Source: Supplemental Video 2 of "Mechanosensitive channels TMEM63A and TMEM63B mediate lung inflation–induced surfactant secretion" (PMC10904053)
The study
The authors ask how stretching of the lung is sensed by the cells lining the alveoli, in particular the alveolar type 2 (AT2) cells, which make and store pulmonary surfactant. They image calcium in intact mouse lungs kept outside the body and connected to a ventilator through the trachea.

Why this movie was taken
It is part of a basic survey of calcium in different lung cell types around mechanical ventilation. SPC-Cre mice express tdTomato-GCaMP6f in AT2 cells. Only the calcium sensor GCaMP6f is shown (green, brighter when calcium rises); the red reference is not. Single widefield panel, labelled 'GCaMP6f in AT2 Post-ventilation 5x speed': filmed after ventilation, played at five times real speed. In the matching figure, lungs were ventilated at 1 Hz with 200 µL tidal volume for 5 min; that this applies to this recording is likely but not stated. No drug is mentioned in the label. Frame interval and scale are not given. Focus was adjusted before and after ventilation.

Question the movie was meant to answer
What does the calcium signal in AT2 cells do after the lung has been ventilated, and how does it vary across the field and over time?

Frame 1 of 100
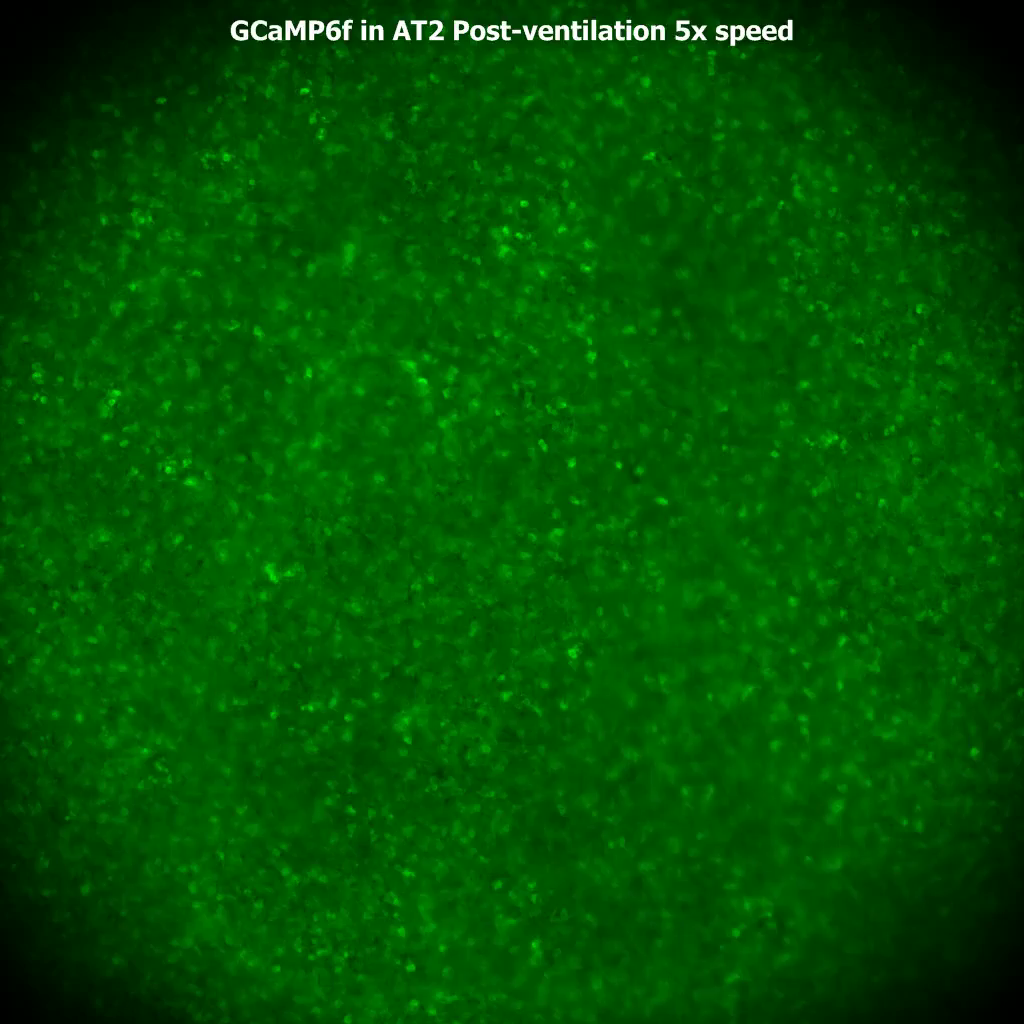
AT2 cells are the compact secretory cells of the alveolar wall, typically sitting at its corners between thin AT1 cells, which cover most of the gas-exchange surface. They store surfactant in lamellar bodies and release it onto the alveolar lining, where it lowers surface tension. In other preparations, a rise in cytosolic calcium promotes lamellar-body fusion, and a single stretch can raise calcium and trigger secretion. The AT2 cell might sense stretch itself, or receive a signal from stretched neighbours, such as ATP or calcium passing through gap junctions; this recording alone cannot separate these routes. It asks whether AT2 calcium stays active once ventilation has stopped, and whether cells act alone or in groups.

Here, many AT2 cells carry a low to moderate GCaMP6f signal, seen as small scattered spots across the lung surface, while a minority, some in small clusters, are clearly brighter. Those cells may hold higher calcium, but without the tdTomato reference they could equally express more sensor or lie closer to focus; the diffuse glow between them probably comes largely from deeper, out-of-focus cells and tissue autofluorescence. No large region stands out as jointly activated. With no pre-ventilation frame, this image cannot show whether calcium is already raised; changes within individual cells over time will be the better evidence.

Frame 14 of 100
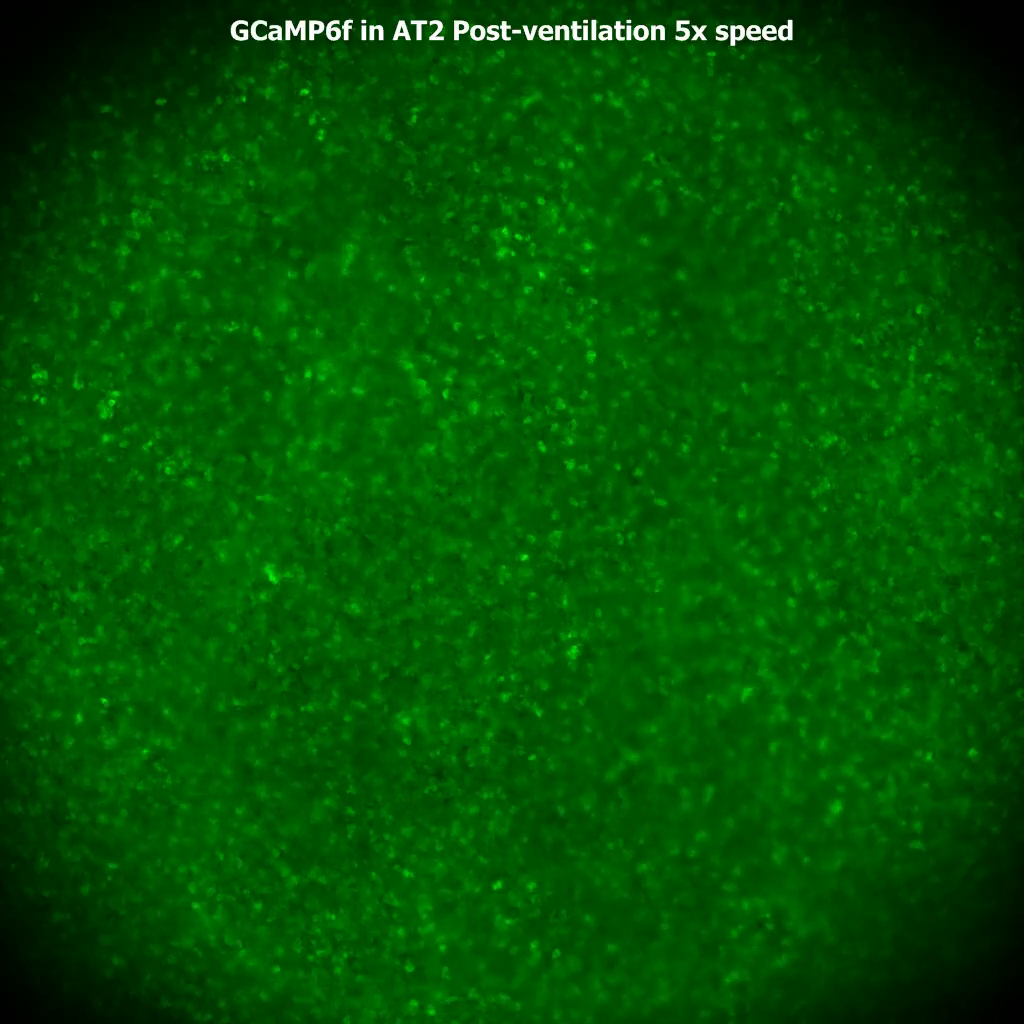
AT2 cells are changing their calcium individually all over the field while the lung is at rest, so activity persists after ventilation stops, although this movie cannot show that ventilation caused it. About 55 cells end this interval clearly brighter against their surroundings than they began, and about 35 clearly dimmer. Near the middle, one previously inconspicuous cell brightens by about frame 6 and is still bright at frame 14, while toward the left edge a nearly dark cell climbs between about frames 7 and 14. Several cells right of the middle that began bright dim over the same interval. Because cells that drift together by only a fraction of a cell width change in opposite directions, focus drift or bleaching is an unlikely main cause, so these are probably real calcium rises and recoveries.

The rise could reflect release from the endoplasmic reticulum or entry across the plasma membrane; in live mouse lungs, blocking store release abolished AT2 calcium increases after hyperinflation (PMC9529882), which favours stores. The slower fading reflects clearance, probably by pumps. No wave spreads from the active cells, which argues against strong coupling here but does not exclude local ATP signalling. Other bright cells, including a small cluster, barely change, so they may hold calcium steadily or simply carry more sensor.

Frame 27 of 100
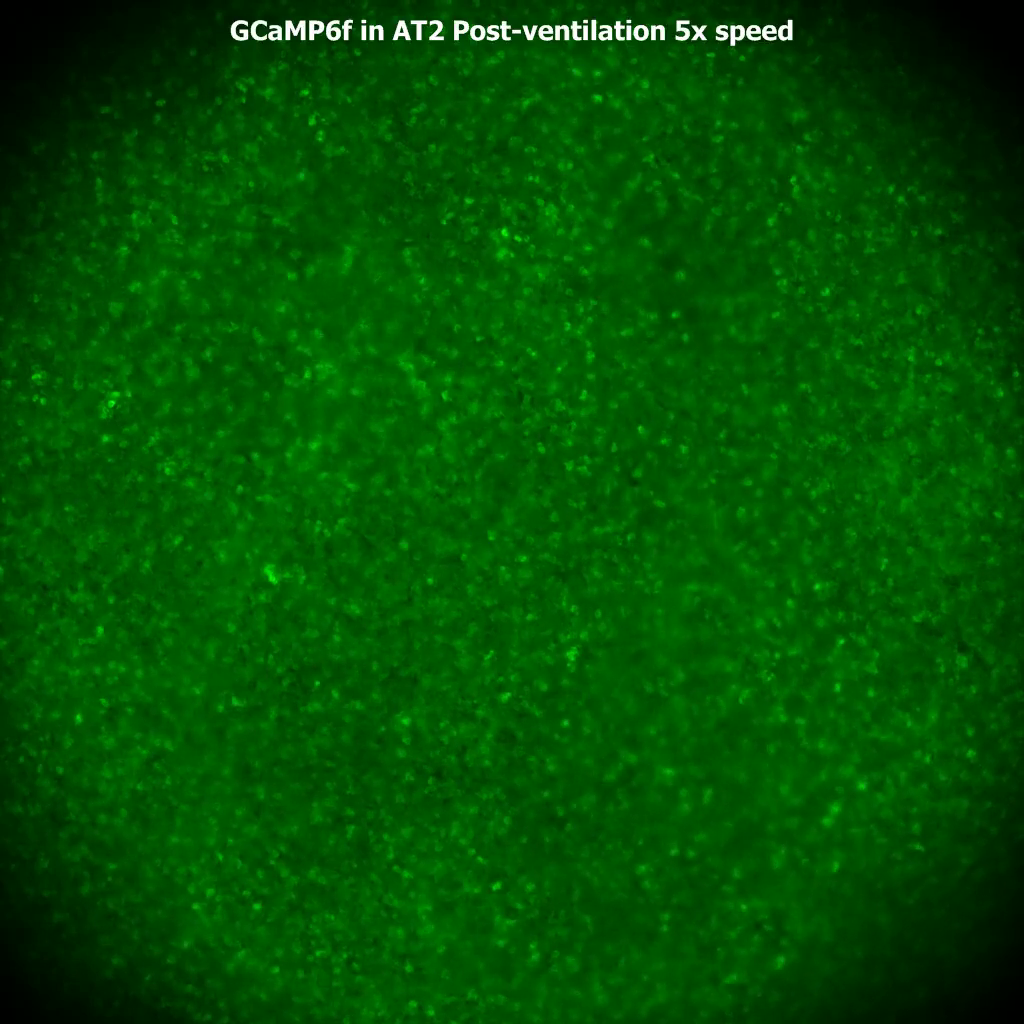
AT2 cells keep firing separate, temporary calcium rises, and new ones still outnumber clear losses: about 64 cells end this interval brighter against their surroundings and about 33 dimmer. The cell near the middle of the field that lit up earlier nears the end of its cycle, staying bright to about frame 20 and then fading toward its surroundings by frame 27. That course fits calcium entry or store release being balanced for a while, then overtaken by clearance.

Other cells start at different times. One up and to its right brightens between about frames 17 and 20 and is fading by frame 27, while another just beside it follows by about frame 23 and remains visible. In the upper cluster, a few cells brighten around frame 20 as several neighbours dim, so even close cells are not synchronised, and no wave links them. This probably reflects differing receptor or store sensitivity, or local signals such as ATP.

Many initially bright cells are dimmer, but others have replaced them, so this interval does not show activity subsiding. Two small clusters stay bright throughout, so their signal may partly reflect sensor level.

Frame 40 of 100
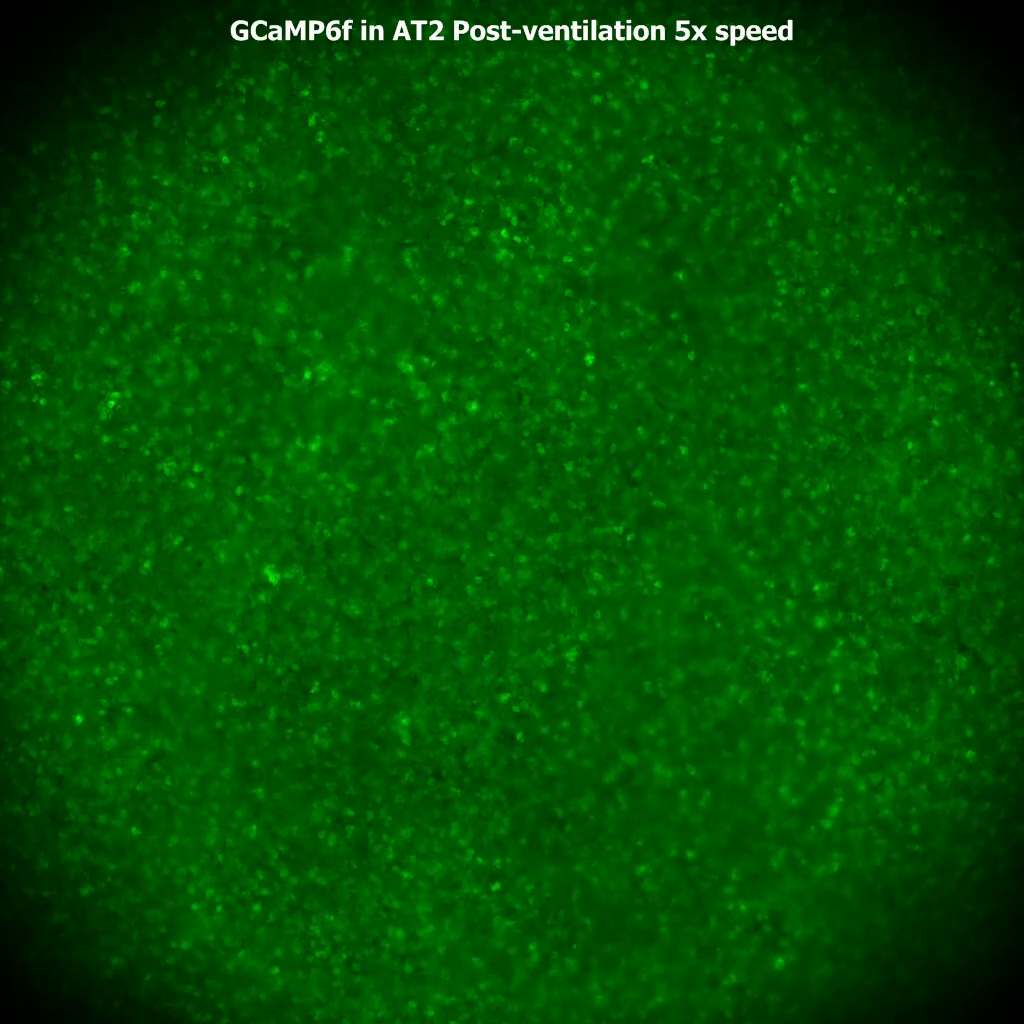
AT2 cells continue to start new calcium rises long after the first ones faded, at a rate still close to that seen before. One already visible cell just above the middle of the field brightens between about frames 29 and 33 and stays bright at frame 40. A second, well to its left, follows around frame 36, and another low on the right side rises around frame 33. At the far left, an already visible cell climbs further, while a cell toward the lower right loses much of its signal.

Each of these rises appears within a few frames and then lasts or declines slowly, so prolonged calcium entry or repeated store release probably sustains it against the pumps. The cells between these sites do not light up in sequence, giving no sign of a travelling wave. Staggered onsets could reflect intrinsic differences in excitability or a lingering local signal such as ATP; the movie cannot separate them. Most cells change little, so only a minority is visibly active at any time.

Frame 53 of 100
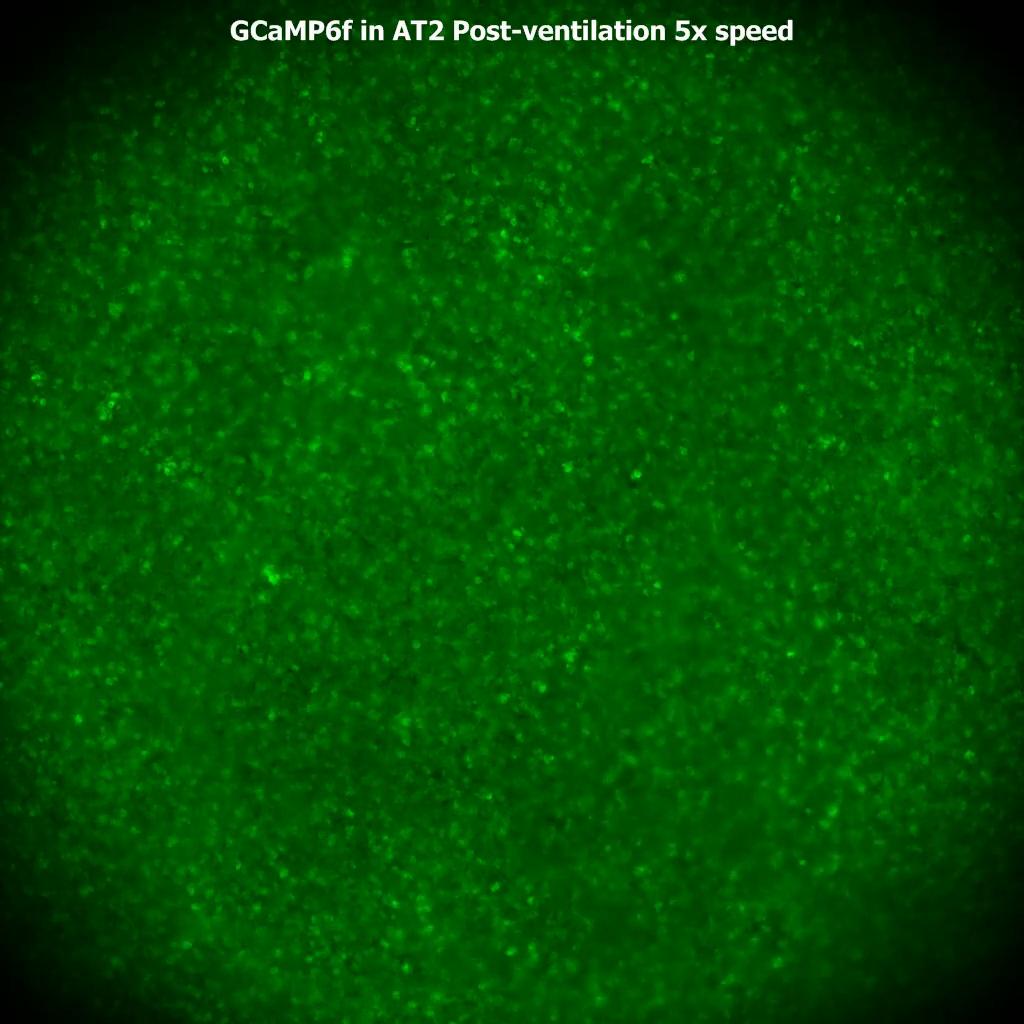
AT2 activity moves to different cells: several that rose in the last interval decline while new ones switch on. The cell just above the middle of the field dims gradually after about frame 40, and the one to its left returns close to its earlier level, so these long signals were temporary and clearance eventually overcame them. The far-left cell slips only slightly and keeps most of its signal, so not every rise has ended.

Between about frames 43 and 51, cells at several sites rise: one near the middle, joined by a partial rise in a cell to its left; one near the lower edge that goes from dark to bright within a few frames; one on the right below the middle; and a small group near the right side that brightens together by about frame 47. By about frame 51, a close pair just below the middle follows. Members of such groups may share a local signal such as ATP or be coupled through gap junctions. The unlit cells between the sites show no continuous wave, and rises are frequent enough across the field that the near-coincidence of distant ones may be chance. The brightest left-hand cluster stays nearly steady.

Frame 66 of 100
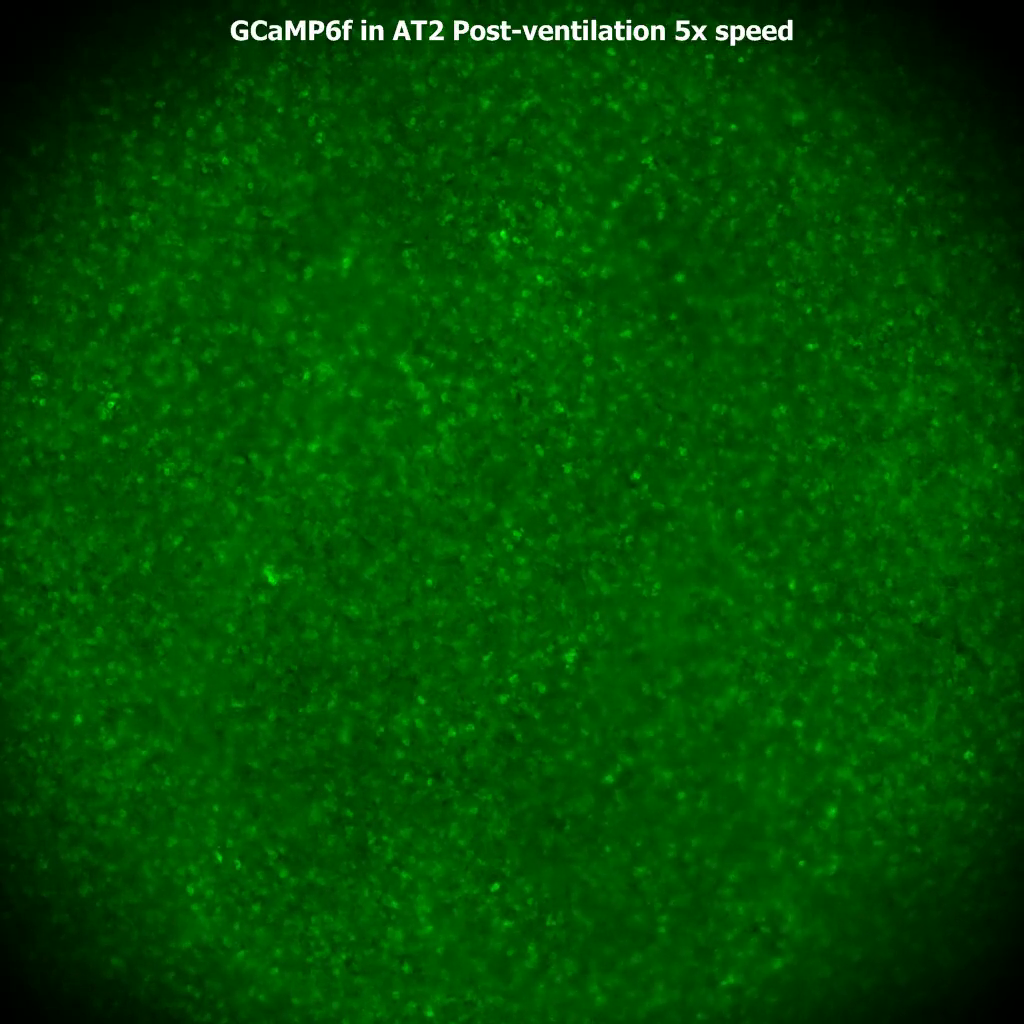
AT2 cells recover from earlier rises while others fire at nearly the same pace as before, so clearance and new calcium signals run side by side. The small group on the right that brightened together sinks back into its surroundings, and the cell lower down on that side fades gradually. Of the neighbouring pair just right of the middle, the left cell loses most of its rise, while the cell that rose first remains visible, though weaker. Similar start times therefore do not enforce similar durations, which probably reflects cell-to-cell differences in calcium entry, store release or pumping.

Below and left of the middle, several cells turn on one after another: one around frame 60, then two nearer the lower edge and close to each other around frames 64 to 66. They occupy a region that was quiet a moment ago, yet they start at different times, and no wave travels between them. In all, about 39 cells end the interval brighter against their surroundings and about 30 dimmer. Some clusters, including the bright left-hand one, stay nearly steady, so uniform bleaching or defocus cannot explain the selective losses.

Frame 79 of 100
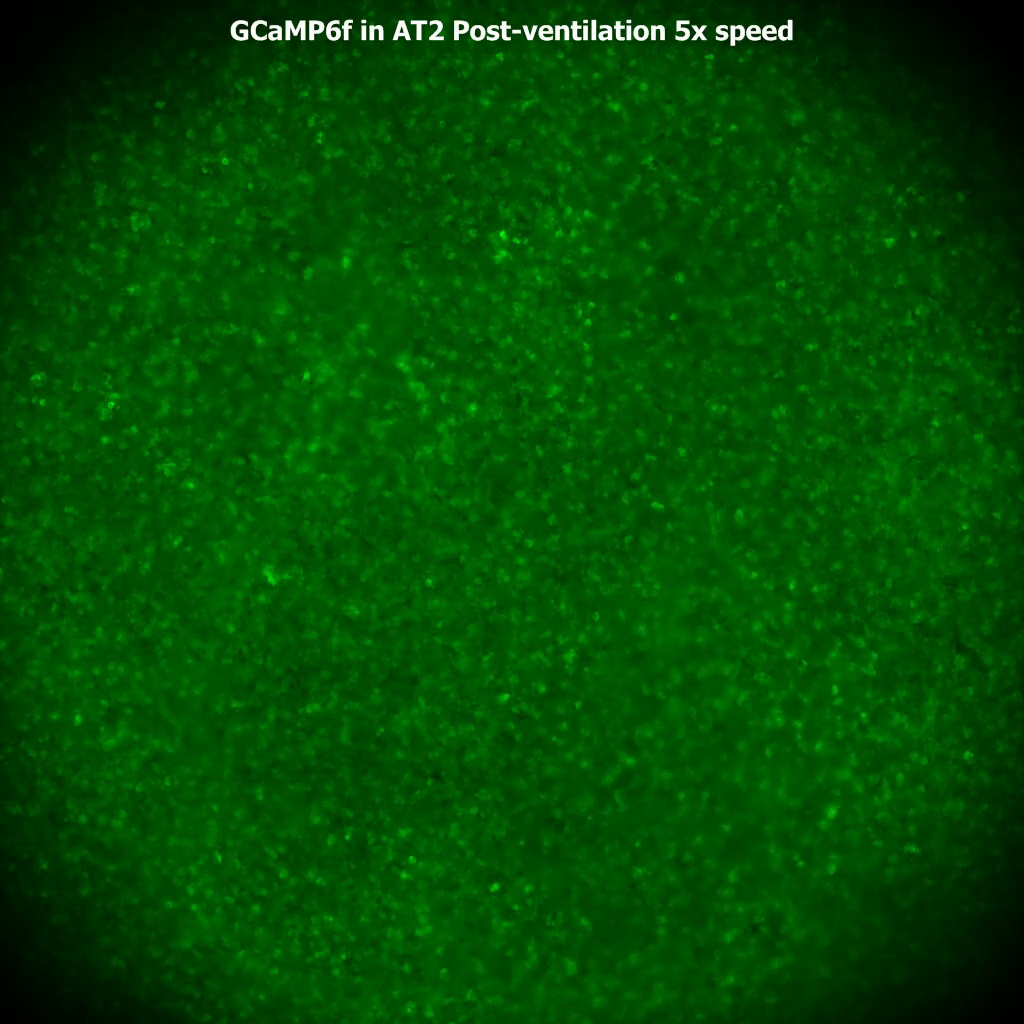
AT2 cells keep recovering in some places while firing in others, and at least one now visibly fires a second time. The cell left of and above the middle that rose around frame 36 and had returned to its starting level brightens again from about frame 70 to 75. Its stores and pumps therefore recover well enough within some 35 frames to support another signal. A cell just right of the middle, already bright when the movie began, also rises modestly from about frame 70 and remains visible at frame 79, while a slightly higher neighbour loses its signal.

Above and right of the middle, two adjacent cells brighten between about frames 66 and 70, perhaps through a shared local signal such as ATP or gap-junction coupling, though no wave spreads from them. Below the middle, a small bright group fades slightly, and a cell farther down and to the right fades by about frame 75. This slow decline again fits clearance gradually overtaking entry or store release. The long-steady left-hand cluster is somewhat dimmer, so bleaching or focus may contribute there, but neither readily explains local rises beside losses. Most cells change little, so activity remains confined to a changing minority.

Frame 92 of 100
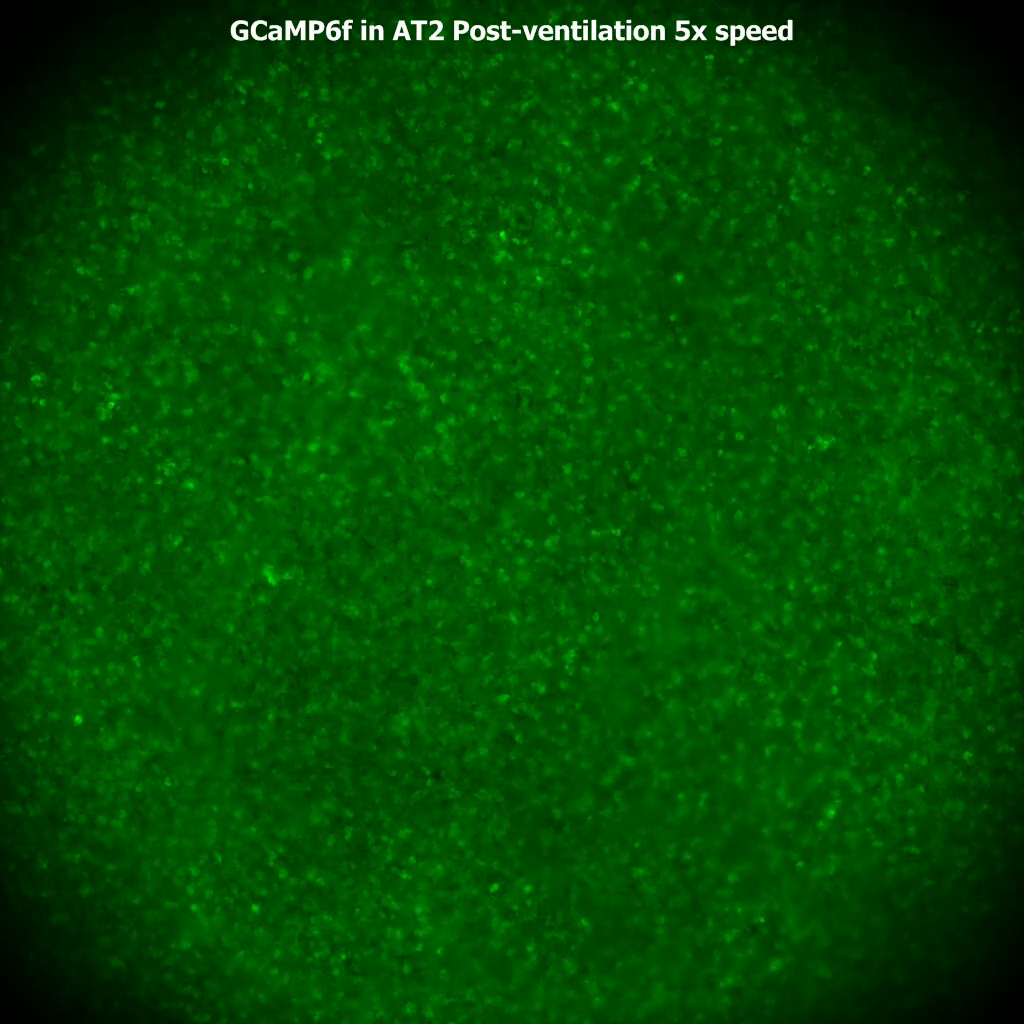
AT2 cells that fired earlier fire again, so the same cells go through repeated calcium cycles near the end of the recording. The compact group near the right side that rose around frame 47 and then recovered brightens again by about frame 88 and holds; a small cell at its edge leads at about frame 85, and a neighbour on the other side that took part before stays quiet. Membership therefore changes from one episode to the next, which argues against tight coupling. Closer to the middle, a short row emerges from one end: the right-hand cell, which also rose around frame 30, brightens by frame 88, and the left-hand one follows at about frames 90 to 92. Near the lower left edge, a single, already visible cell climbs to a brighter level over the same frames.

Such clustered onsets could come from ATP or gap junctions, but cells stretched alike could also respond alike. No wave crosses the quiet cells between these sites, so any shared signal seems short-ranged.

The cell just right of the middle that rose around frame 70 fades between about frames 82 and 90, completing another long but temporary rise. Several cells in the upper and middle field also dim. Slight bleaching may contribute, but it cannot produce the new rises.

